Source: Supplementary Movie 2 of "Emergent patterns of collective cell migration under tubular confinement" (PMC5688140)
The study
The authors culture epithelial cells in straight, transparent PDMS microtubes of circular cross-section, 25 to 250 µm in diameter and about 1 mm long, coated inside with fibronectin. Cells are seeded as a sheet in front of the tube openings and can crawl in. The authors ask how tube diameter (confinement and curvature) affects the organisation and movement of the cells.

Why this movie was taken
It belongs to the part that measures cell movement in tubes of different diameters. It shows untreated MDCK (dog kidney epithelial) cells stably expressing histone H1-GFP, in a 100 µm diameter tube. Two views of the same field are side by side: phase contrast on the left, and H1-GFP fluorescence on the right (green, marks nuclei). The tube runs horizontally. The printed clock goes from 00:00 to 20:00, read here as hours:minutes; 61 frames give about 20 min per frame. Scale bar 100 µm.

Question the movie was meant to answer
How do the cells, and the front edge of the cell sheet, behave over time inside a tube of this diameter?

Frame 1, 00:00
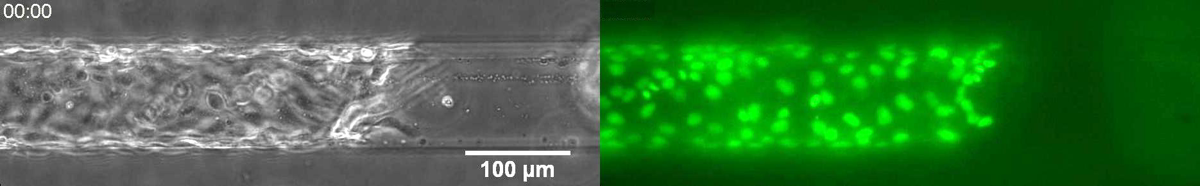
A sheet of MDCK epithelial cells is colonising the fibronectin-coated inner wall of a tube, and at this moment its free edge has empty wall ahead of it. In these cells, cadherin junctions couple neighbours mechanically, while integrins grip fibronectin and actin-driven lamellipodia pull at the edge. Followers can also crawl actively and divide, so advance need not depend on leaders alone. A 100 µm tube has a circumference of roughly 310 µm, enough for many cells side by side, so the front is a closed ring on a curved surface. The experiment asks whether that ring advances steadily and how coordinated the cells are behind it.

The sheet already occupies nearly 400 µm of the visible tube. H1-GFP nuclei are scattered across the whole width and crowded along the side walls, where the curved layer is seen edge-on. That fits a wall-lining layer around a lumen, although this projection superimposes near and far walls and cannot prove it. The front is uneven: its nuclei trace an indented edge, and phase contrast shows thin, oblique, streaked material beyond them, probably spread lamellae. Farther ahead there are no nuclei, so the wall there is apparently uncolonised. Speed and direction cannot be judged from one frame.

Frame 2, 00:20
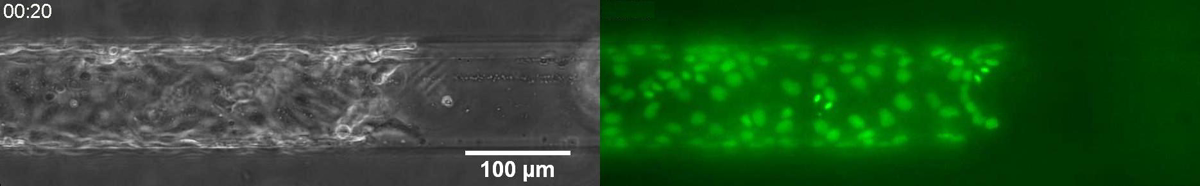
Over these 20 minutes the sheet moves slowly and rearranges, with no major advance. Behind the front, many H1-GFP nuclei shift a few micrometres toward the empty wall, but unequally: some move nearly 10 µm while others barely change, and one touching pair separates. Followers therefore share a forward bias without moving as a rigid block, consistent with cells crawling while cadherin junctions still hold them to their neighbours. At the front, the indented line of nuclei persists with only a slight gain, while the streaked material ahead changes shape, probably lamellae extending and retracting faster than the cell bodies follow.

In mid-sheet, two small, intense, closely paired H1-GFP bodies now stand out, probably chromosomes separating in anaphase; a similar pair near the front is more ambiguous. Division would add cells behind the edge, though one such event cannot explain this drift. The uniform dimming of the other nuclei is likely an illumination or exposure change, not histone loss.

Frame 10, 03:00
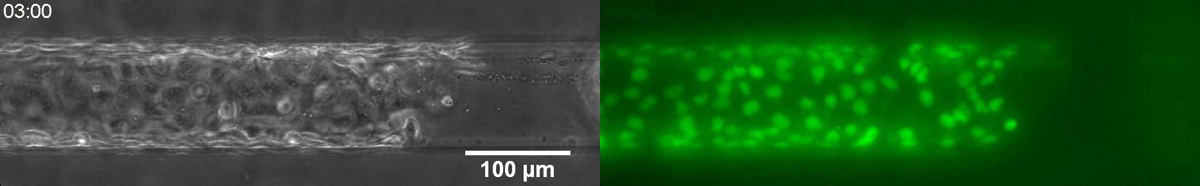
The followers are now crawling forward at least as fast as the nuclei at the front. Over 2 h 40 min, trackable H1-GFP nuclei far behind the edge move about 15-40 µm toward the empty wall, while the leading nucleus gains roughly 20 µm. Advance therefore involves the whole visible sheet, although these displacements alone cannot separate active crawling from pushing or pulling by neighbours. Unequal speeds stretch some spacings: a small rear pair drifts apart, and a nucleus-poor gap opens behind the front group along one side wall. The layer still looks continuous there in phase contrast, so those cells have probably spread rather than torn apart.

The edge itself is uneven. Along that same wall, thin material reaches about 50 µm farther, with faint H1-GFP signal near its tip late on, perhaps an out-of-focus leader. On the opposite side, an elongated protrusion shortens and rounds beside the leading nucleus, probably retracting. The mid-sheet anaphase-like bodies lose their brightness by 01:20, consistent with chromatin decondensing after division.

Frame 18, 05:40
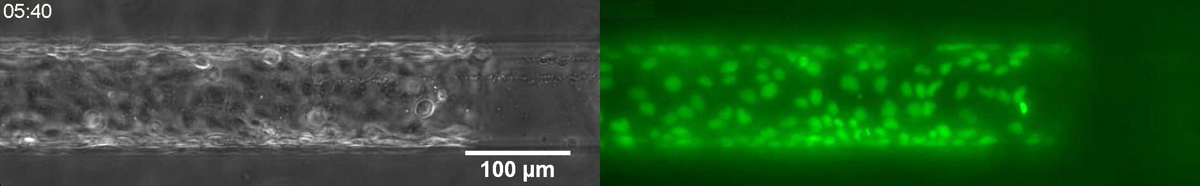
The front ring is evening out as its lagging side catches up. Along that wall, the edge advances roughly 50 µm in 2 h 40 min, and nuclei follow, so the retraction seen there earlier was temporary. On the opposite wall, thin lamellae reach well ahead by 04:40, then the visible streaks shorten as H1-GFP nuclei move up behind them.

Between the walls, the leading nucleus gains only about 10 µm by 04:00 and stalls. By 05:20 a cell at that position is rounded, with its H1-GFP in a compact, plate-like body, so a cell at the front, probably this leader, has entered mitosis and weakened its grip on fibronectin.

Followers arrive faster than the front moves. Most trackable nuclei farther back gain about 30 µm, against roughly 10 µm close behind the edge, and nuclei pack densely along the lagging wall, so cells are probably being compressed behind a slow front. Both walls overlap in this view, so some of the packing may only be apparent. A mid-sheet cell goes from metaphase plate (04:00) to anaphase (04:20), separating its chromosomes along the tube axis.

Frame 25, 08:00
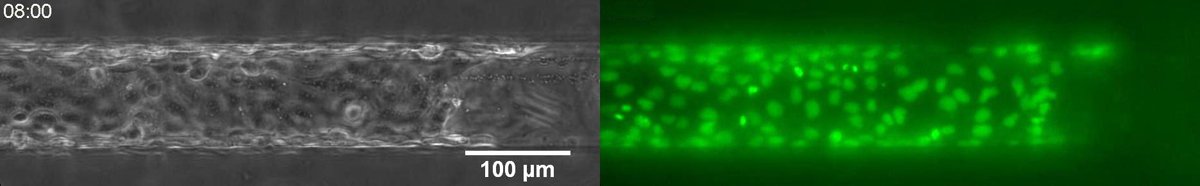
The front is becoming uneven again, so the evening-out noted at 05:40 was temporary. Along the side wall that led before, a small group of H1-GFP nuclei advances roughly 45 µm and opens a gap from the nuclei behind. Between the walls, the front nuclei gain only about 20 µm, while nuclei close behind them gain about 30-50 µm. Followers are therefore catching up with a slow edge, and from 07:20 nuclei crowd into a transverse row behind a refractile ridge, perhaps piled-up cell bodies or a contractile actin edge.

Mitosis probably contributes to the lag. The front cell holds a metaphase plate through 06:20, enters anaphase by 06:40, and places its daughters side by side along the edge rather than one ahead of the other. Yet by 07:40 fine streaks lie well ahead of the row, probably a thin, nucleus-free lamella that has resumed exploring the wall.

Followers also divide. Cells in mid-sheet at 06:40 and 08:00, and one farther back at 07:00, separate their chromosomes roughly along the tube axis, but another far behind separates them across it at 07:40.

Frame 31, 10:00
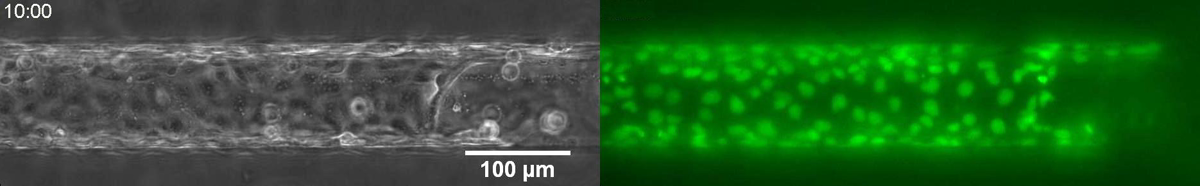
The front is splitting into two advancing flanks and a stalled middle. H1-GFP nuclei gain roughly 40 µm along both side walls, while the row between them makes no net progress, leaving a concave edge. There, the streaked lamella fades by 09:20-09:40, and the refractile ridge moves slightly backward as a smooth arc appears by 10:00. Lost protrusion plus contraction, perhaps by an actomyosin cable, could explain this. A compact, bright nucleus in the stalled row at 09:20-09:40 is probably another mitosis.

Followers still arrive: mid-sheet nuclei mostly move 20-35 µm forward, and the crowded nuclei along the leading wall fill much of the gap ahead of them. Farther back, most nuclei away from the trailing wall gain less than 10 µm, so the drive to move now weakens toward the rear. Five more followers reach clear anaphase; four separate their chromosomes roughly along the tube axis, but one at 08:40 separates them across it.

Rounded bodies appear beyond the edge, perhaps cells shed into the lumen or loosely attached; the foremost shows no clear H1-GFP.

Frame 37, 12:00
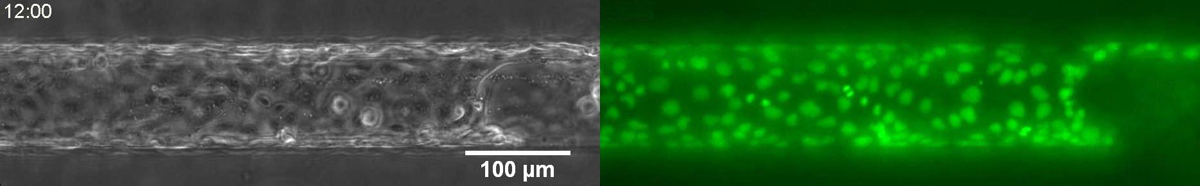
The stalled middle of the front is moving again: its H1-GFP row gains about 20-30 µm, and the refractile arc advances with it. The leading flank gains at least 35 µm and its tip leaves view, while the opposite flank gains only about 10-20 µm, so the edge stays concave. Contraction along a concave arc anchored at its flanks should pull it forward, as in epithelial wound closure, so the cable I suggested at 10:00 would explain this advance better than the stall. Followers offer another cause: mid-sheet nuclei gain about 35 µm, more than the row itself, so they could be crawling up and pushing.

Edge mitoses do not prevent progress. One front cell reaches anaphase at 10:20, separating along the edge; its neighbour follows at 11:20, separating roughly along the tube. Just behind, a rounded cell with condensed H1-GFP shifts about 15 µm forward from 11:00 to 12:00, less than most neighbours. Rounded mitotic cells crawl poorly, so adjoining cells probably carry it. Several followers also divide around 11:20-12:00, adding cells well behind the edge.

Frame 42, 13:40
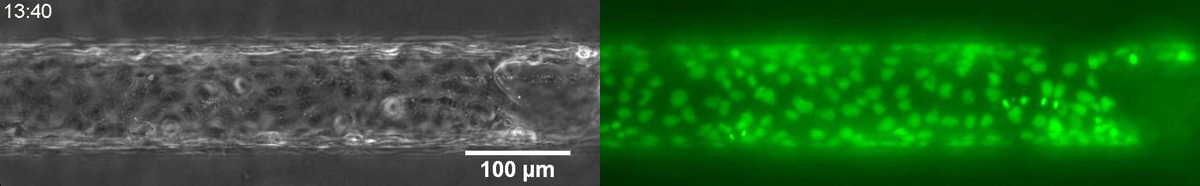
The front's middle is now outrunning its flanks, but not as one unit. Its foremost H1-GFP nucleus gains nearly 40 µm, against about 20 µm for the tip of the trailing flank. Nuclei next to the leading wall also gain only about 20 µm, so the compact transverse row staggers and the edge slants. The refractile notch there stays sharply curved yet lags, which weakens my cable explanation: in flat MDCK gaps, edges advance faster the more concave they are, and the actomyosin cable is strongest there (PMC4510701). Crawling by front cells and followers probably contributes.

The sheet no longer moves as a whole. Mid-sheet nuclei gain about 30 µm, but far behind, most nuclei away from the leading wall gain 5 µm or less. The rear has probably run into crowding, or no longer feels the pull of the free edge.

On the leading flank, a nucleus advances about 28 µm by 13:00, then nearly stops as its H1-GFP becomes compact and bright, probably mitotic rounding with loss of traction. By contrast, a follower moves forward about 10 µm between 12:40 and 13:00 as its chromatin condenses into a plate, probably carried by neighbours. It reaches anaphase by 13:20, and a nearby plate by 13:40, both separating along the tube axis.

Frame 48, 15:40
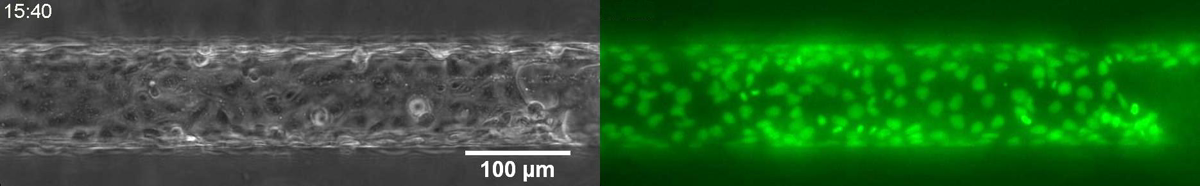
The middle of the front now advances as a more coordinated group. H1-GFP nuclei near the curved notch, which lagged before, gain about 30 µm, the foremost mid-front nucleus about 25 µm and the trailing flank tip about 20 µm. Between them, one edge nucleus moves forward but also slides toward the trailing wall, narrowing into a spindle parallel to the edge. Its cell is probably being stretched along the concave margin, which again favours edge tension, perhaps from an actomyosin cable, acting alongside crawling.

Far behind, net flow has nearly stopped between the walls: many nuclei shift only a few micrometres in 2 h, and one cluster drifts about 20 µm backward while cells along the trailing wall move up to 30 µm forward. Neighbours there are probably sliding past one another, so the rear is decoupled from the advancing edge.

The foremost cell condenses its chromatin into a ring by 15:20 as a rounded body appears there, probably prometaphase. On the leading flank, the suspected mitosis is confirmed by anaphase at 14:40, and a cell behind it follows at 15:20. Several followers form transverse plates around 15:00 and separate roughly along the tube axis by 15:20.

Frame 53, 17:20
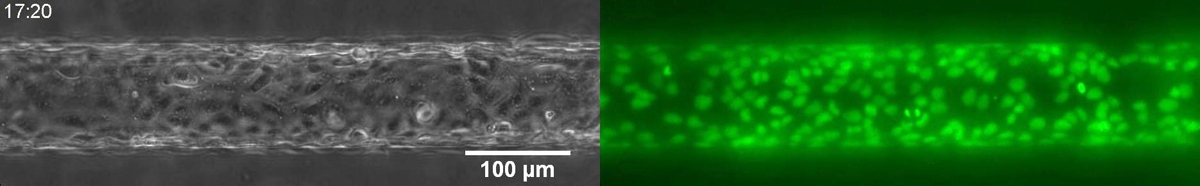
The front is being drawn out along the trailing wall while its curved notch stalls. H1-GFP nuclei at that flank's tip gain about 34 µm, compared with about 19 µm on the leading flank, and notch nuclei gain nothing or slip back a few micrometres. The refractile arc persists until 16:20, then fades by 17:00, and the spindle-shaped nucleus rounds and drifts back. Loss of an actomyosin cable would explain this loss of tension, but the piled-up edge may instead have flattened into a thin lamella that has left its nuclei behind.

The foremost cell does divide, reaching anaphase along the tube axis by 16:00. Its front daughter then advances about 28 µm alongside a neighbour, while its rear daughter hardly gains ground, so the sisters end about 36 µm apart. Resumed crawling by the front daughter, or traction from its neighbour, probably drives this, since anaphase alone separates chromosomes much less.

One follower separates across the tube by 16:20, an exception to the usual axis; another divides along it by 17:20. Near the front, a third still holds a plate.

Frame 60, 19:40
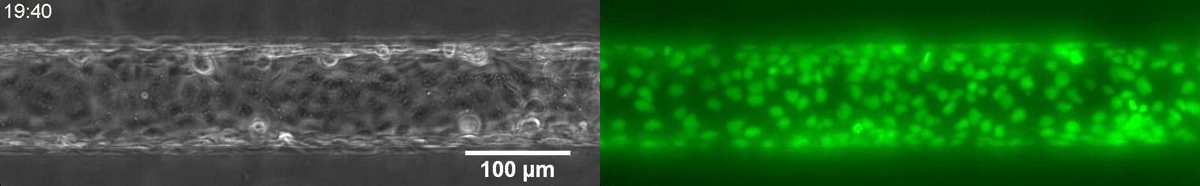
The stalled notch is moving again, so the 17:20 pause was temporary. One large H1-GFP nucleus there advances about 38 µm in 2 h 20 min and its neighbour about 30 µm, most of it before 19:20. The refractile arc does not clearly return, so resumed crawling or traction from cells ahead is likelier than a re-formed cable. The foremost cells are now near or beyond the field's edge.

Followers about 80 µm behind the row keep pace, gaining about 40 µm. Between them and the row, an existing nucleus-poor region moves forward and widens a little as bordering nuclei slide toward the side walls or fade, probably out of focus. Cells there have probably spread thin, and this need not be a tear. At the far rear, nuclei hardly move.

The near-front plate separates along the tube axis by 17:40. A neighbour forms a plate at 18:00 while still advancing, then divides along the edge by 18:40. Followers also divide.

Rounded refractile profiles multiply along both walls, perhaps rounded or extruding cells, or fluid-filled blisters; phase contrast cannot distinguish these.

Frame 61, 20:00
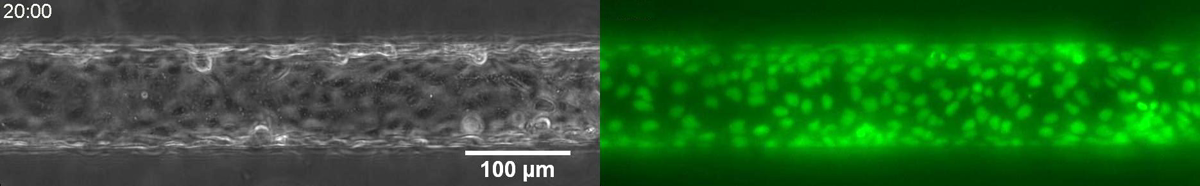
The sheet is still moving at the end of the record, but unevenly along the tube. A broad band of followers, roughly 80-250 µm behind the far end of the field and spanning nearly its whole width, carries its H1-GFP nuclei forward about 6-12 µm in 20 minutes. Most nuclei ahead of it gain only 0-5 µm, except a crowded group along the trailing wall that moves about 6-10 µm, and nuclei behind it hardly move. The band is therefore closing on slower cells in front and stretching away from a nearly stationary rear.

Near the crowded group, two small, bright H1-GFP bodies, probably newly divided daughters, move about 9 µm together. Their spacing stays near 10 µm while one turns, so spindle elongation cannot explain the shift; neighbours moving at similar speed probably carry them.

With the front beyond reliable view, this interval cannot show what the edge is doing. Over 20 h, the sheet has populated the visible tube through persistent but fluctuating advance, with local pauses, recoveries and divisions throughout, rather than as a rigid, uniform ring.

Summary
MDCK cells colonise a fibronectin-coated tube as a connected sheet, probably lining the wall around a lumen. Integrin-based crawling presumably provides traction and cadherin junctions couple neighbours, but neither is labelled. At 00:00, the sheet has an uneven edge with empty wall ahead. By 03:00, H1-GFP nuclei far behind the edge move forward at least as fast as leading nuclei, so the whole visible sheet participates. The lagging side catches up by 05:40, but the edge soon becomes uneven again as followers crowd up behind it. Between 08:00 and 10:00, its middle stalls while both flanks advance, leaving a concave margin with a refractile arc. The middle resumes by 12:00, its foremost cells outrun the trailing flank by 13:40, and the notch pauses again around 17:20 before recovering by 19:40. From about 12:00 the rear of the sheet, especially between the walls, nearly stops, and some cells there drift backward, while cells nearer the front keep moving. Divisions occur throughout, at the edge and far behind it, adding cells as the sheet spreads. By 20:00, nuclei populate the visible tube, and a band of followers moves while the rear is almost still.

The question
The movie answers partly. In this 100 µm tube, cells advance persistently as a cohesive but deformable sheet, and the front is not a uniform ring. Between 00:00 and 12:00, mid-front nuclei gain roughly 100 µm (about 8 µm/h), while the leading flank gains at least 180 µm before leaving view. The frames at 00:00, 05:40, 12:00 and 15:40 show the changing edge; 20:00 shows the filled field, but no longer the front. Followers share the forward bias at first, often outpacing the edge; later their speed falls toward the rear, so coordination does not extend through the whole sheet. Crowding could cause this, but it is not tested here. One tube cannot show what diameter changes, and superimposed near and far walls prevent mapping motion around the circumference. They also hide the lumen, although the study's companion 3D recording of such a tube shows nuclei around an open centre.

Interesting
First, most clearly resolved follower divisions separate along the tube: 24 of 33 lie within 30° of its axis and only 3 within 30° of the transverse direction. Divisions on the side walls are foreshortened, but 13 of 21 away from those walls are also axial, so the bias is not just a viewing effect. Of 8 edge divisions 5 are axial, too few to show a difference. Axial tension or cell elongation may orient spindles; in stretched frog tissue, division follows cell shape and needs functional cadherin (PMC6381790). Confidence in the bias is moderate to good, in its cause low. Three-dimensional spindle imaging, with and without disrupted junctional tension, would test it.

Second, the concave edge carries a refractile arc, and a nucleus beside it narrows parallel to the margin by 15:40; the arc then fades as the notch stalls. An actomyosin cable could explain this, since in flat MDCK gaps the cable is strongest and the edge fastest where it is most concave (PMC4510701). But the sharply curved notch lagged at 13:40, which argues against a simple version, and piled-up cells could look similar. Confidence is low. Live myosin imaging and laser cutting of the arc would distinguish them.

Third, rounded mitotic cells within the sheet still shift forward with their neighbours, although one leading-flank cell nearly stops. Neighbours probably carry them through junctions; confidence is moderate. Tracking mitotic cells after acute E-cadherin disruption would test this.

